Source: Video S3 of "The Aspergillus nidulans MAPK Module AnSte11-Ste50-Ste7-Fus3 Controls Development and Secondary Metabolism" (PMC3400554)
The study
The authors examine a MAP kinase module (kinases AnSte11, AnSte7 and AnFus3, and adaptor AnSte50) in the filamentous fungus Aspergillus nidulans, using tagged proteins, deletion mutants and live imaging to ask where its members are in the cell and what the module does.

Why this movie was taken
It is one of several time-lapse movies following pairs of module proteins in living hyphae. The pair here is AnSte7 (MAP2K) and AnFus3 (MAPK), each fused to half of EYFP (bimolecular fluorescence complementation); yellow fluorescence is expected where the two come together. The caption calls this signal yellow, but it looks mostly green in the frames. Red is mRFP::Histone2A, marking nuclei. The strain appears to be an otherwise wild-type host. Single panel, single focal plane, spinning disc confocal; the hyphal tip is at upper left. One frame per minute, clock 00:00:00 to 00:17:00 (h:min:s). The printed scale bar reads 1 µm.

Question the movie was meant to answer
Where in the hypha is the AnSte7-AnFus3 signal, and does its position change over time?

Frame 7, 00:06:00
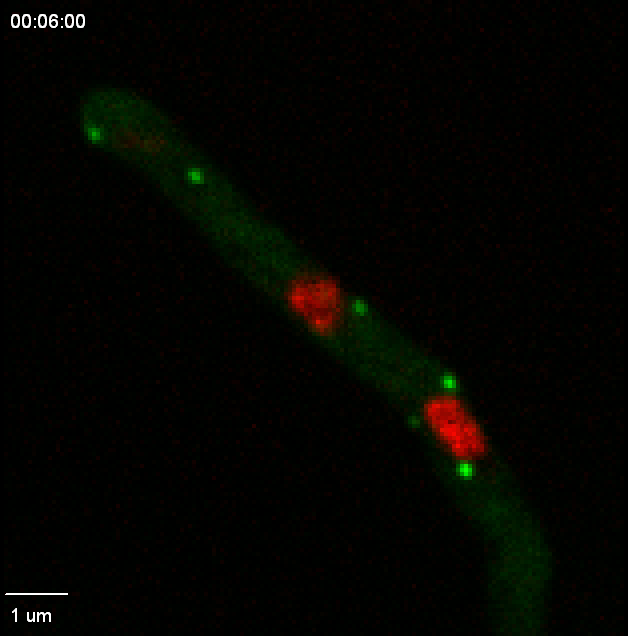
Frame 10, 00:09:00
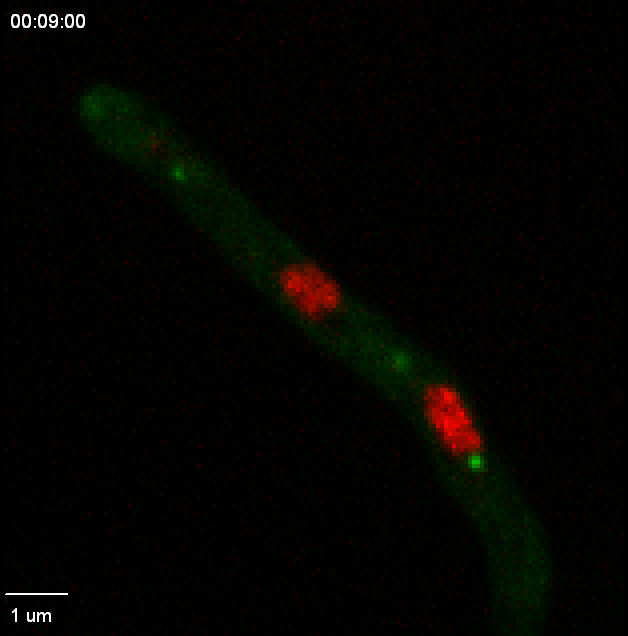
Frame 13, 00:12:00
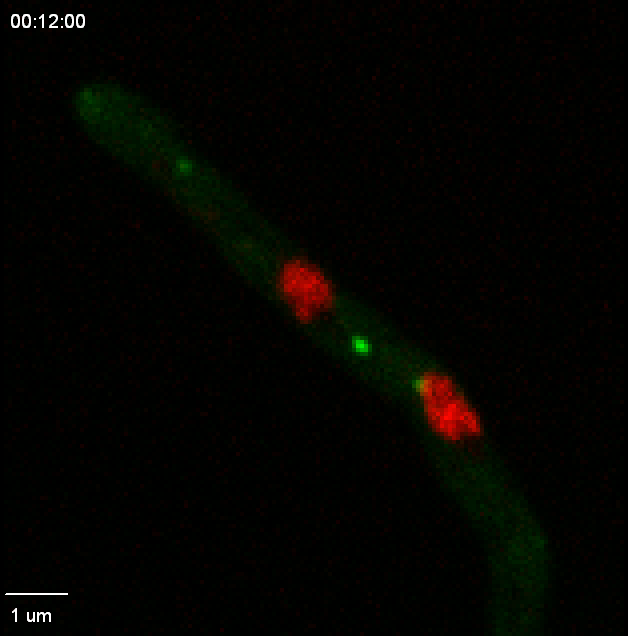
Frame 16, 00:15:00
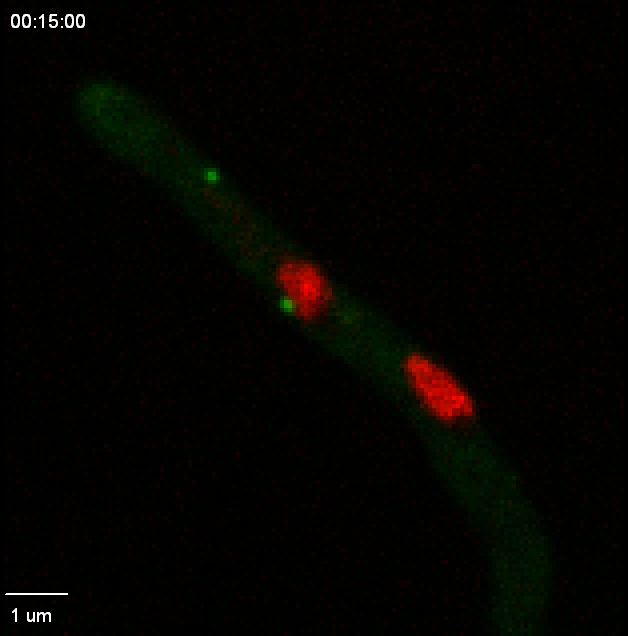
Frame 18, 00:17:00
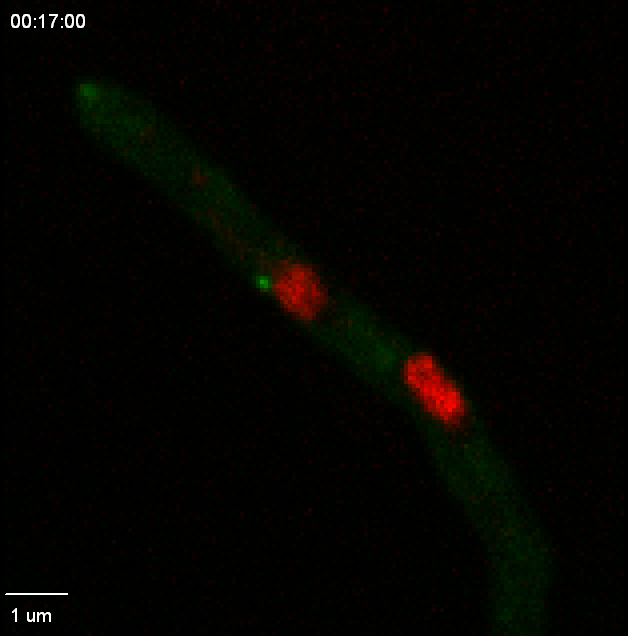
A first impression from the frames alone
A waiting cluster seems to be picked up by an advancing nucleus and sits on its pointed front. Frames: a dim spot holds nearly the same place from 11 to 13 min while the nucleus advances to it and overlaps it. At 14 min the nucleus tapers tipward and a spot sits on that point, displaced tipward together with the nuclear end. At 15 min the nucleus is farther forward and the spot is no longer visible. Inference: contact may come from nuclear movement plus capture, not only from delivery of clusters. A spot on the leading point could mark a spindle pole body or microtubule attachment site, where pulling force acts. Only one frame shows the pointed arrangement.

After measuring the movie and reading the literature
Kinase cluster touches a nucleus's pointed front once
In one fungal hypha a cluster of two signalling kinases lay beside a nucleus and, in a single frame, at its pointed front end, but it moved differently from the nucleus; a weak hint that clusters sit on the side a nucleus is moving toward is not secure and its cause is untested.

AnSte7 and AnFus3 together make bright mobile clusters in the hypha. The first reader proposed that one cluster waited, was picked up by an advancing nucleus, and sat on its pointed front, perhaps at the spindle pole body. That last idea cannot be tested here: there is no pole marker and one focal plane.

The picture is real, once. In frames 12-14 a dim spot stays within a fifth of a hyphal width while the trailing nucleus edges tipward and comes to overlap it. In frame 15, one frame of 18, a spot lies 3 degrees off the nuclear axis at the tipward edge, when that end is narrowest. Drift and colour bleed do not make the point.

The proposed sequence does not hold. Between frames 13 and 14 the spot goes back 12 px while the nucleus goes forward 2; between 14 and 15 the spot goes forward 33 px and the nucleus 9. If it is one cluster, it moved past the nuclear edge rather than being carried. It may not be one cluster: contrast nearly doubles and another spot is 43 px away, against 34.5. A dim spot was also on this nucleus's flank from frame 5. None of five other movies shows such a capture.

Is the front special? Relative to the hyphal tip, no clear excess: 4 of 19 near-nucleus spot-frames within 15 degrees, 2.0 expected (p=0.13). Relative to each nucleus's own movement the answer went against my reading: 15 of 29 spot-frames in six movies were on the leading side, 8.1 expected, p=0.005. That treats repeated frames as independent. Keeping each of 12 contact episodes whole gives p=0.12 (0.04-0.12 over thresholds), and without frames 12-15 the main movie shows 2 of 8, 2.1 expected. I call it an insecure hint; a nucleus bumping into clusters would produce it as well as docking.

The simplest account remains clusters that shuttle and touch nuclei in passing, one touch coinciding with a tapered nucleus; ends also taper without spots. The source paper reports contact, bouncing back and moving on, counts nuclear contacts, and prints this 14-min frame without comment. Leading-end centrosomes are reported in an oomycete; I found no report placing this pair there.

A test: image the pair with a spindle-pole marker in 3D every few seconds, in many hyphae, scoring leading against trailing sides per contact.

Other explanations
1. Transient docking at the leading side or spindle pole body of a moving nucleus: about 15%. For: frame 15; leading-side excess per spot-frame (15 of 29 vs 8.1); leading-end centrosome on stretched oomycete nuclei. Against: excess not secure by episode and mostly carried by frames 12-15 in the main movie; spot slides 24 px relative to the nucleus in that minute; no pole marker. 
2. Advancing nucleus meets a stationary cluster and captures it (first reader): about 8%. For: frames 12-13 (spot +4 px, nucleus +8 px); a moving nucleus bumping clusters would also give the leading-side excess without capture. Against: frames 13-15, the earlier flank spot, 0 of 5 movies. 
3. Frame 15 spot is a different cluster: about 30%, can be true together with any of the others. For: contrast nearly doubles; 43 vs 34.5 px. Against: the dim spot is nearer and the bright one has an onward partner at 34.7 px. 
4. Projection only, spot above or below the envelope: cannot be excluded in one focal plane; about 10%. The authors attribute a disappearing spot in S2 to the focal plane. 
5. Green bleed making a false point: excluded, a check.

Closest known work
Nearest: PMC3400554 (source, opened by passages): same movie, clusters contact nuclear envelopes and move between nuclei; the frame is printed in Fig S7A. Left as new: only the description of one tapered-front contact and an insecure leading-side hint. 
PMC6775453 (opened, passages): centrosome protein at the leading end of stretched Phytophthora nuclei; same geometry, but an oomycete, no MAPK, and it says fungal nuclei are less flexible. 
PMC6224500 (opened, passages): HamE and HamE-SteC at hyphal tip, membrane and nuclear envelope in A. nidulans; no tie to nuclear movement in passages read. 
PMC7223695 (opened, passages): A. fumigatus homologues mostly cytoplasmic, some at tips and septa; tip-to-nucleus route called unknown. 
PMC3944740 (opened, passages): other A. nidulans kinases (SepH, An-Cdc7, CkiA) at spindle pole bodies; no MpkB passage matched. 
PMC12991151 (opened, passages): mpkB and steC expression rises in endosome-motility mutants; no such localisation in passages read.

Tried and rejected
Drift: about one native pixel in frames 12-16. Bleed: none. Tipward-pole preference: no significant excess (power). Outline protrusion at spots, six movies: not significant in the main movie, insensitive measure. Taper per frame: pointed ends occur without spots. Leading-side test on six movies: excess per spot-frame that runs against my reading; weakened when episodes are kept together and frames 12-15 removed, so kept as a hint. S2 looked like a repeat, but its pointed corner persists when no spot touches it. Searches for this module at nuclear poles found none.

